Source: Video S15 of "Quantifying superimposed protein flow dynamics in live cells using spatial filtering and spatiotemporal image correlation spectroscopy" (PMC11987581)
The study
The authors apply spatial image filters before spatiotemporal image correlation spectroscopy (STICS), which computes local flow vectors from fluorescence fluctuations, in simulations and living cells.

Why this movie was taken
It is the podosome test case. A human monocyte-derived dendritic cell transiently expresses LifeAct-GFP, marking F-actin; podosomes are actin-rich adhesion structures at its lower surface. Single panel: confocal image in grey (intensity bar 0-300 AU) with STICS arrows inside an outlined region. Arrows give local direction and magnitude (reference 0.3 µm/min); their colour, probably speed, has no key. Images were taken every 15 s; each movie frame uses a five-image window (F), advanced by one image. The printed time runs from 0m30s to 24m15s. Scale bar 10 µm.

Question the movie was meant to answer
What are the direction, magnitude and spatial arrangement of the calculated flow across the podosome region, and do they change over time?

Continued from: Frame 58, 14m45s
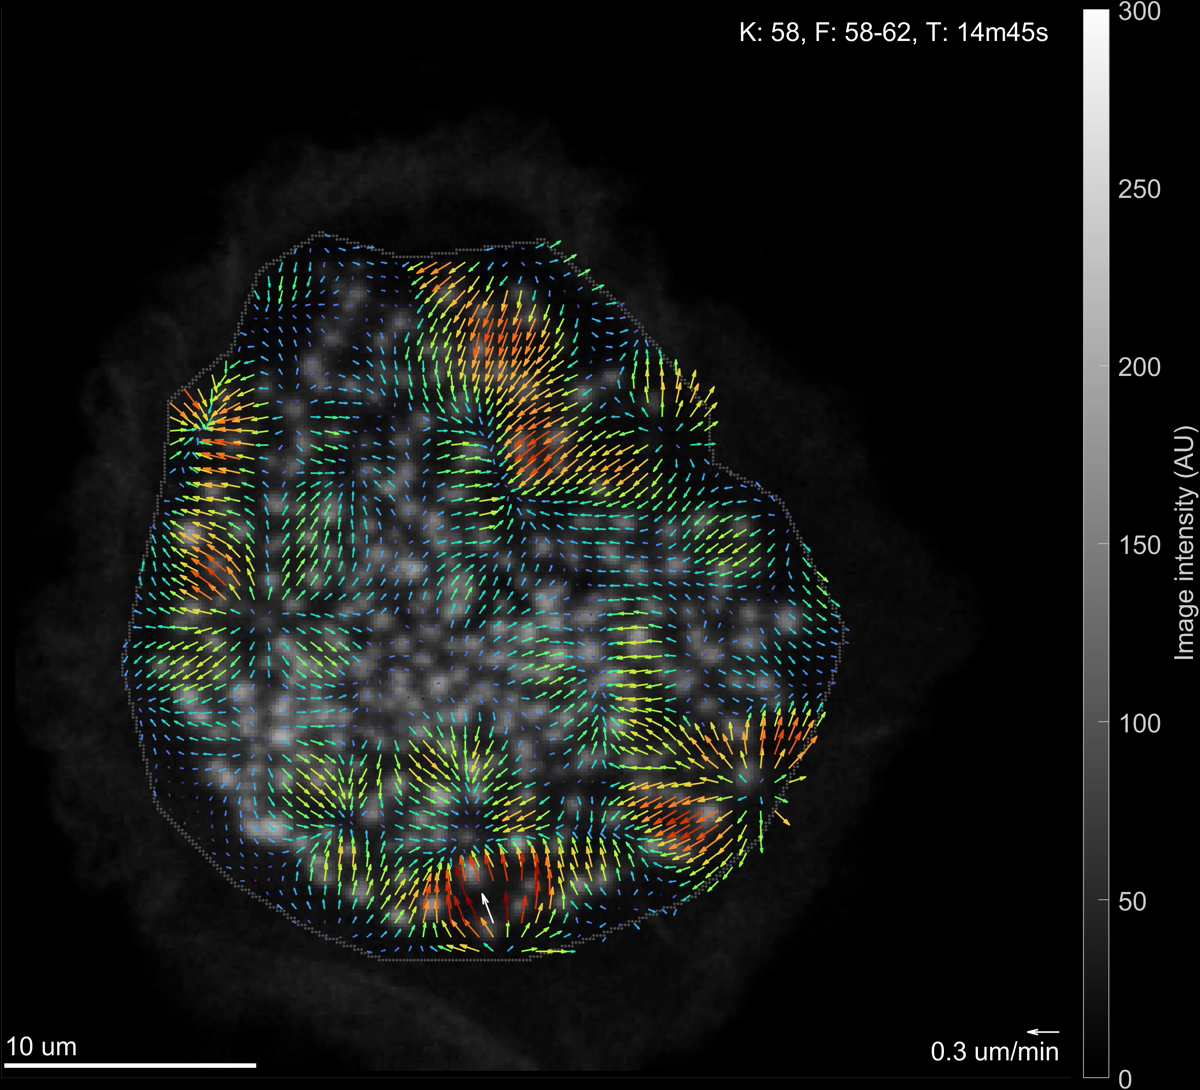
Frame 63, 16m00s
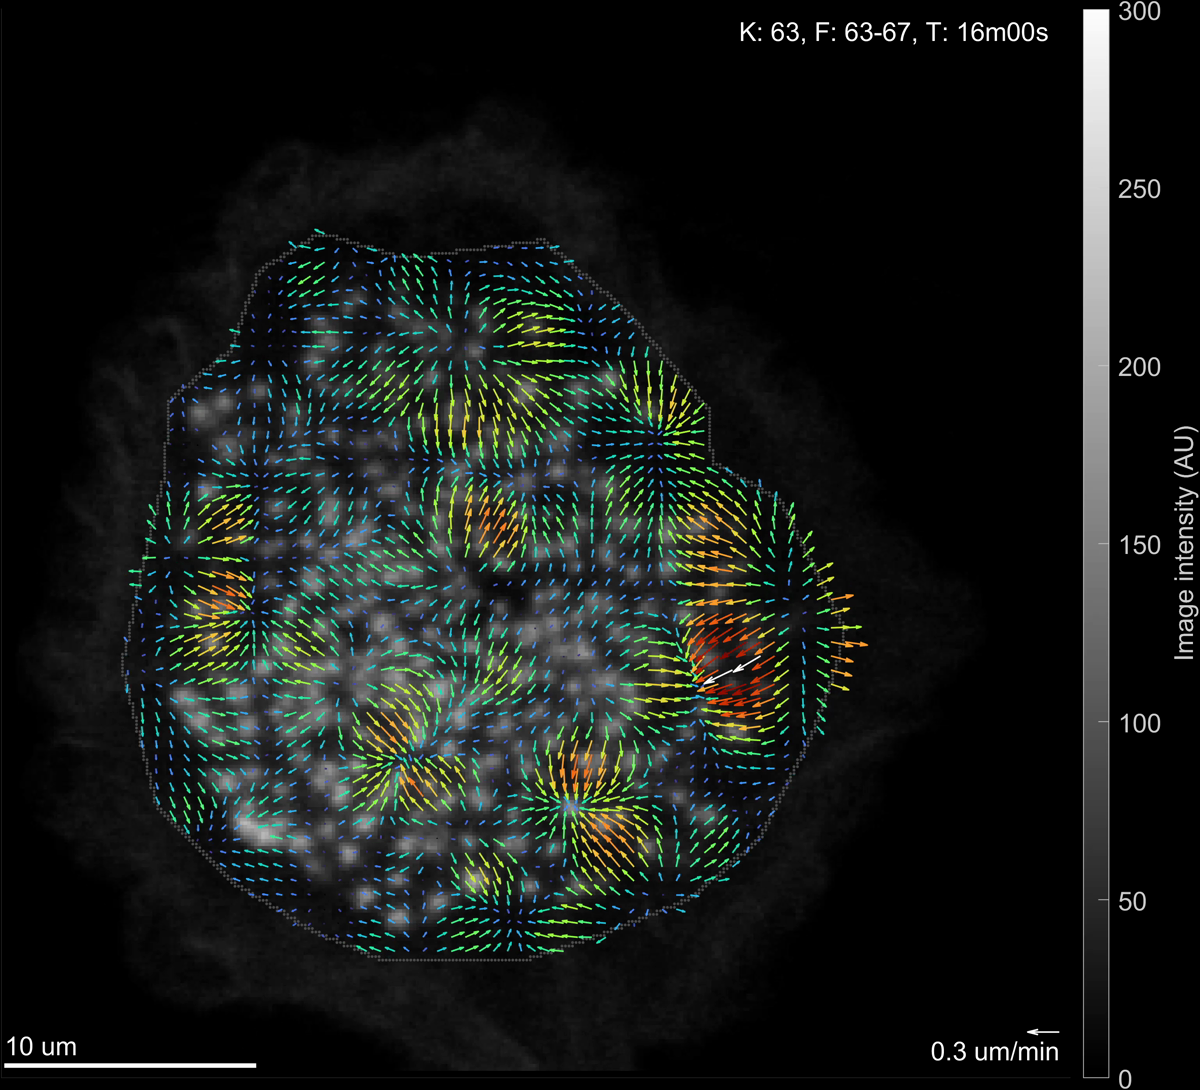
The dendritic cell has dismantled much of the podosome group in its lateral lobe. Cores filled the lobe at 14m45s, but its F-actin has fallen by almost half and the area is now largely dark. Vectors diverged from beside the lobe margin from about 15m30s and strengthened to about the reference speed. They still run fast toward the cluster, where they meet opposing flow along a line. Local disassembly beside surviving cores is the likeliest cause, though released contractile links could contribute. The dimming makes the fastest vectors uncertain.

On the flank, strong marginward flow at 15m00s to 15m30s faded as a small group of cores brightened near the margin toward the sparse end, as expected if podosomes assembled there. The divergence's source meanwhile moved rearward, and the flow left on that flank is weaker and mainly inward.

The cloud has opened around a dark gap, but many cores persist. Since about 15m45s, vectors have converged in the rear part of the cluster, replacing the rear-margin flow that faded by 15m15s. F-actin there has brightened by about a third, so podosomes were probably assembling in the rear while the lobe lost them.

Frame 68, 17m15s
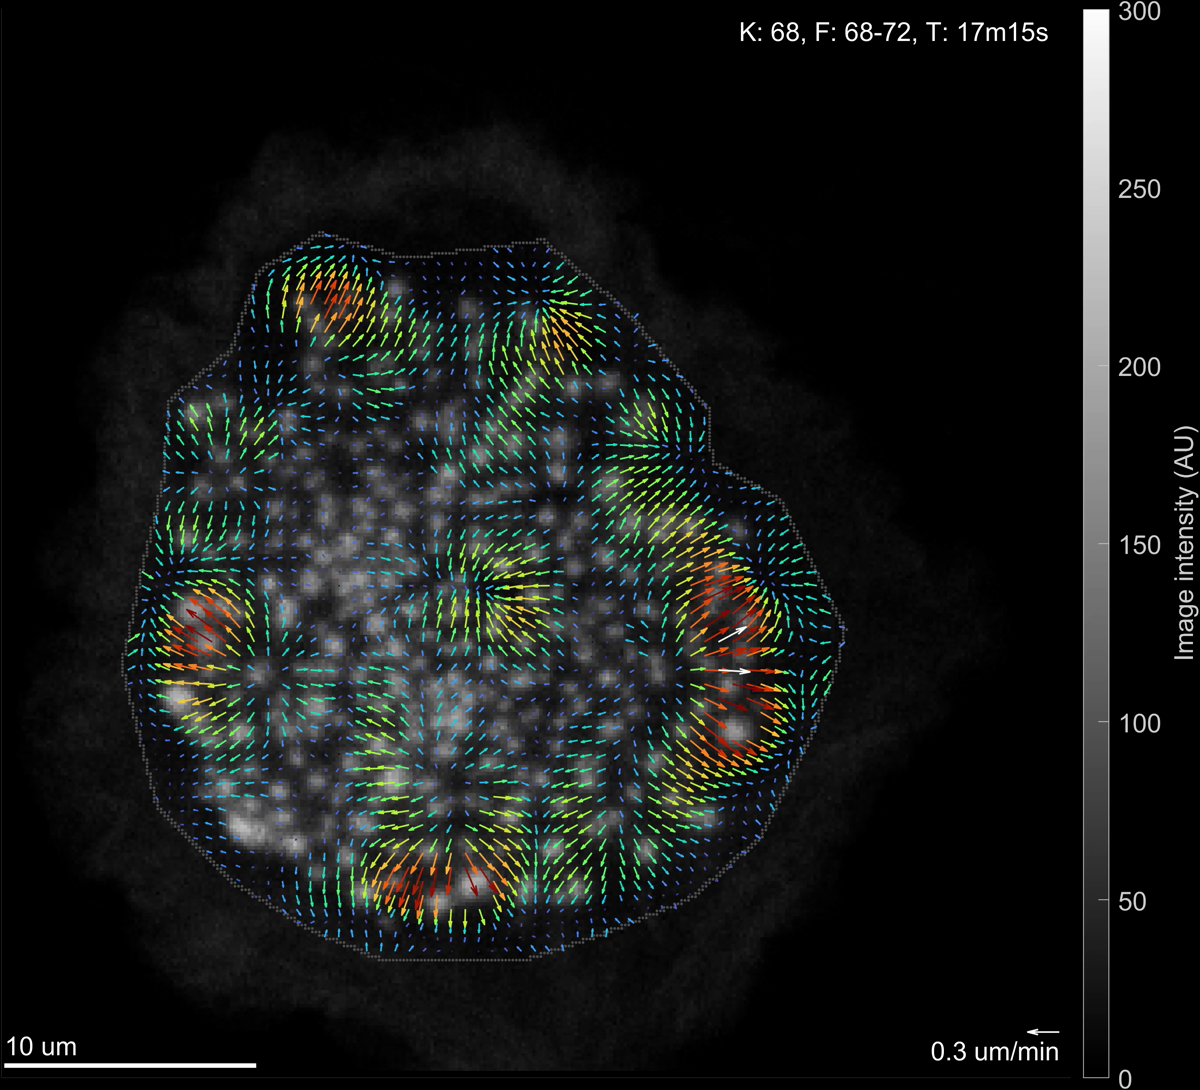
The dendritic cell is rebuilding podosomes around much of its cluster's periphery. In the lateral lobe, flow reversed within about 45 s: opposing flows still met there at 16m15s, cluster-side flow dominated by 16m30s, and outward vectors at about the reference speed have filled it since 16m45s. Scattered bright cores now occupy the recently dark lobe, which has regained about a quarter of its F-actin, while about as much was lost on its cluster side. Assembly at the margin beside loss further in explains both better than core travel, which would cover well under 1 µm at these speeds.

The flank turned from inward to fast outward flow by 16m30s, with bright cores near the margin and a thinned source behind. At the rear, marginward flow from 16m45s accompanied new bright cores, replacing the earlier inner convergences. These changes are nearly simultaneous, but each site has its own source, so they may be coincident local events rather than cell-wide coordination.

The cloud's dark gap has partly refilled, and vectors have converged there since about 16m45s, which fits local assembly.

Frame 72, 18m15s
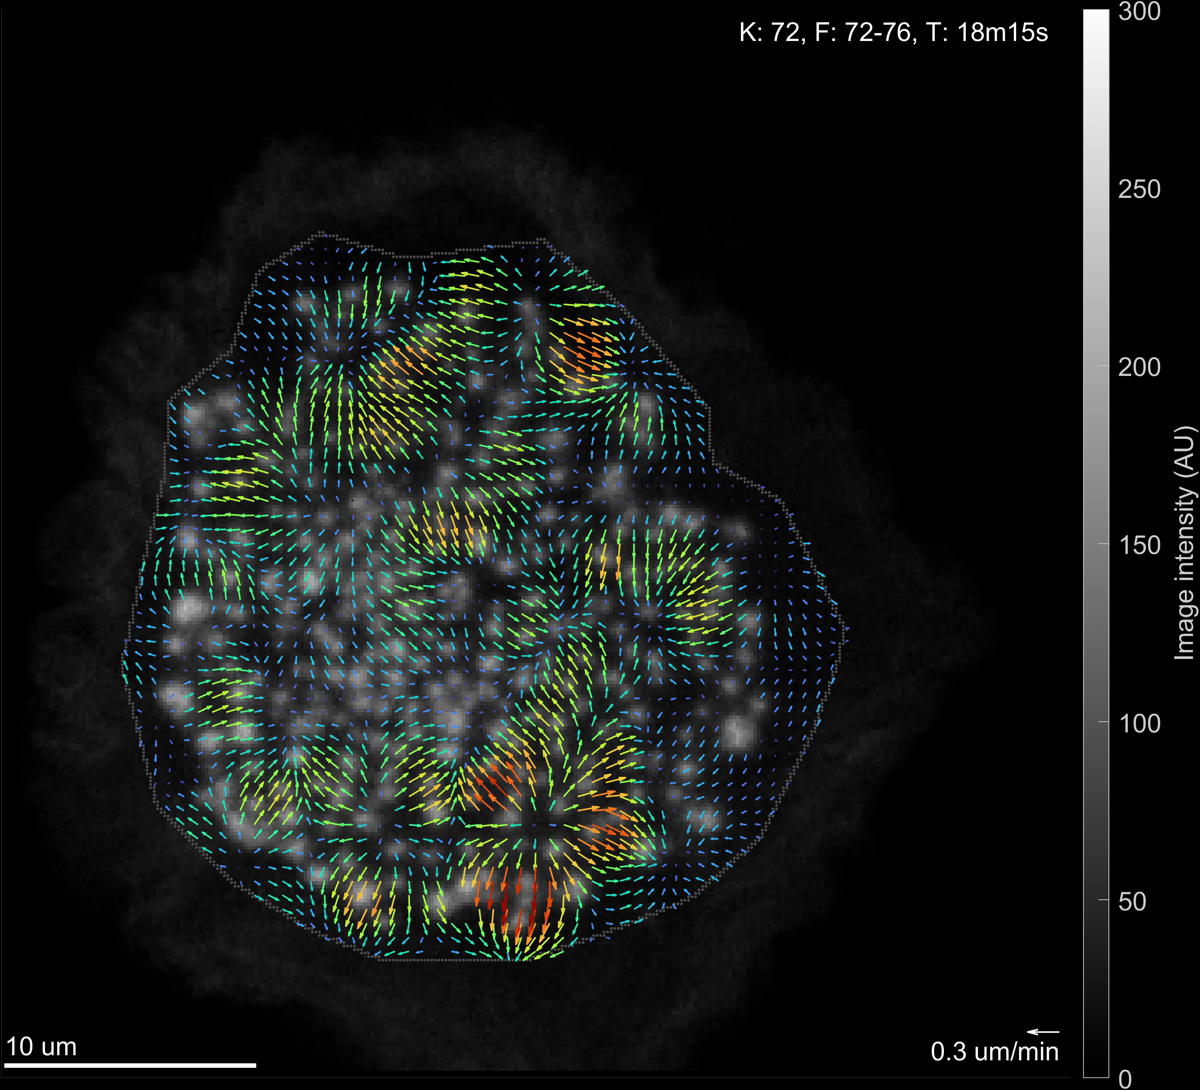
The dendritic cell's simultaneous marginal flows have ended, leaving podosomes where two of them passed, and actin reorganisation has moved inward. Outward flow on the flank and in the lateral lobe largely faded by 17m45s to 18m00s, and bright cores remain near both margins. Their persistence after the vectors fade favours local assembly over continuing transport.

Between cloud and lobe, a radial flow around a dark gap peaked at 17m45s and collapsed within about 15 s, as F-actin there fell by about a third. The neighbouring convergence in the cloud had already gone by 17m30s, but that patch has kept the actin it gained, so assembly there outlasted its flow.

A new source then opened in thinned actin between rear and lobe. It was weak at 18m00s and now drives vectors at about the reference speed toward cloud, lobe and rear margin. Another spread began between the cloud and the sparse end at 17m45s, now with strong flow toward the sparse end. Local core loss beside surviving neighbours is likely in both, though released contractile links could contribute.

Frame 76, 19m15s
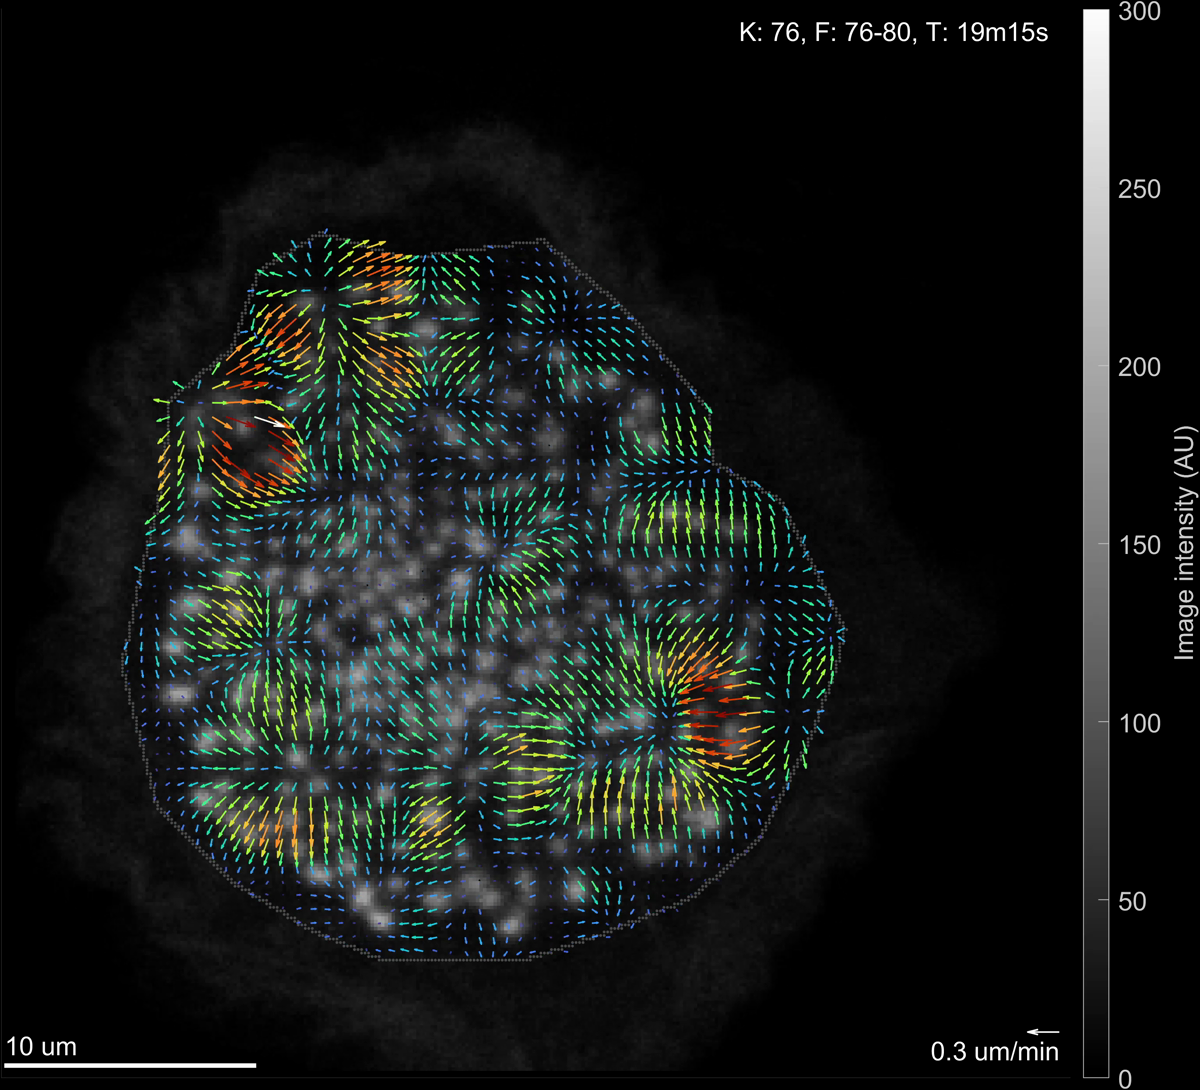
The dendritic cell has lost podosome actin near two margins, while its cloud has opened into separate cores extending toward the lateral lobe. The source between rear and lobe weakened by 18m30s and was gone by 18m45s, leaving bright cores along the rear margin, so the flow was again shorter-lived than the podosomes beside it.

In the lobe, flow has run inward from the margin at about the reference speed since 18m45s. It now converges with flow from the rear and cloud on a spot toward the cluster, as the marginal core bright at 18m15s has largely dimmed. F-actin at the meeting point has risen by about a third since 18m15s, so actin loss outside and assembly further in probably draw these vectors; actomyosin pulling remains possible.

On the flank near the sparse end, vectors spread around bright cores at 19m00s, then curled around a darkened patch at 19m15s. F-actin there has fallen by about a quarter, so podosomes were probably disassembling; the curl and one extreme vector lie in dim actin and need not mean rotation.

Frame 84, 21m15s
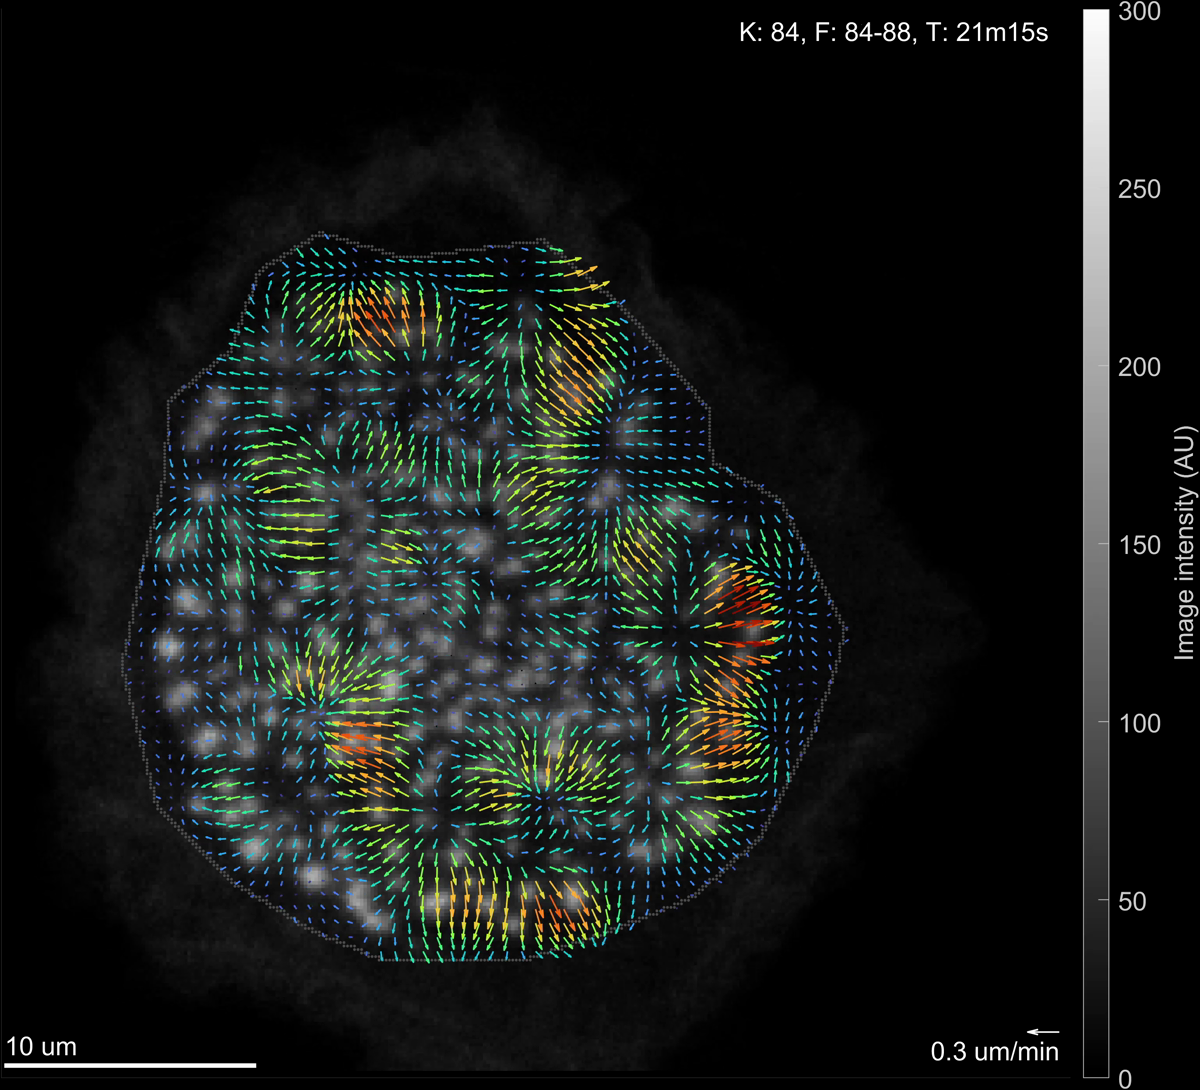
The dendritic cell briefly rebuilt one broad podosome field across flank, cloud and rear, then began opening it at several places. The inward lobe flow persisted at about the reference speed at 19m30s but was gone by 20m00s. By 20m15s cores crowded most of the cluster while vectors inside it were small, so this filling was probably unsynchronised assembly in place rather than gathering of podosomes.

Actin then thinned between cloud and lobe from about 20m30s, losing about a quarter. A radial pattern followed by 21m00s, and outward flow near the reference speed now fills the lobe. Fast flow also runs toward the rear margin and from the thinning cloud toward the flank, where marginal cores stay bright. Local disassembly inside surviving cores fits, though released contractile links could contribute. Several margins act together again, but each flow has its own source, so coincidence is as likely as coordination.

In the sparse end, the flank-side curl was gone by 20m00s; fast flow shifted to the region's edge, where its speed is uncertain.

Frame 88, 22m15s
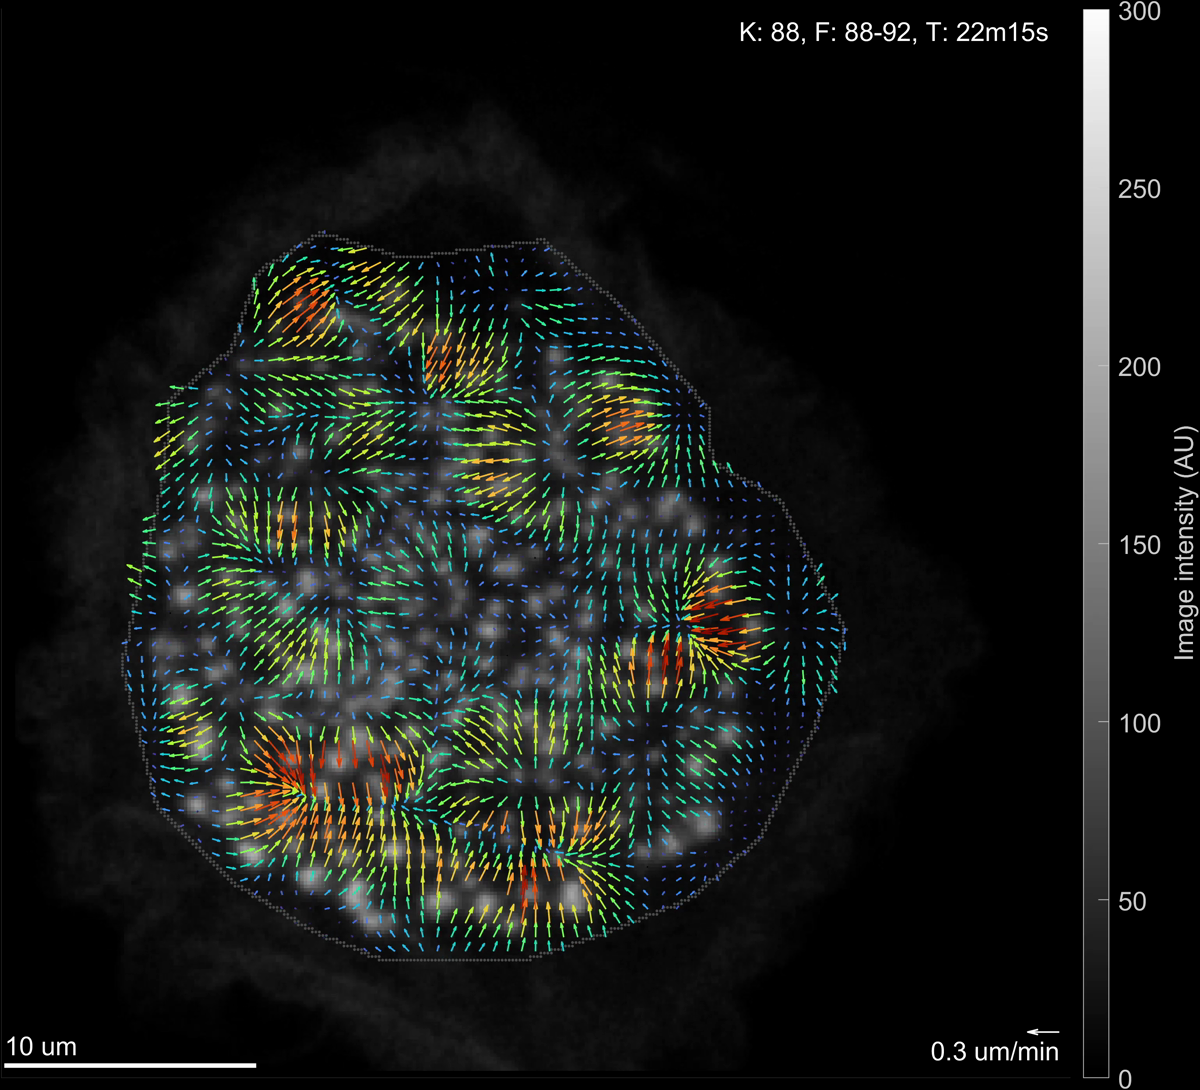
The dendritic cell has reversed its actin flow at the lobe and rear, so the outward marginal episode lasted only about a minute. Lobe flow weakened by 21m30s. Since 22m00s, flow close to the reference speed has run inward from the margin, joined by actin flow from the rear side, and meets close to where vectors had diverged at 21m15s. F-actin there, lowest around 21m45s, has just begun to recover, so it may be reassembling while outer cores are lost, though actomyosin pulling remains possible.

At the rear, marginward flow ended by 21m45s, as cores crowded toward the flank corner. Flows from the margin and cloud now meet in a gap between bright groups of podosomes, where F-actin has already risen by about a quarter, so cores are probably assembling there. The two margins turned nearly together, which may be coincidence.

The cloud's column toward the sparse end lost about half its F-actin after vectors spread from it at 21m30s to 21m45s, probably local disassembly. A radial pattern in the cloud's middle, clear at 22m00s, has already weakened after F-actin fell by about a third, with many cores persisting.

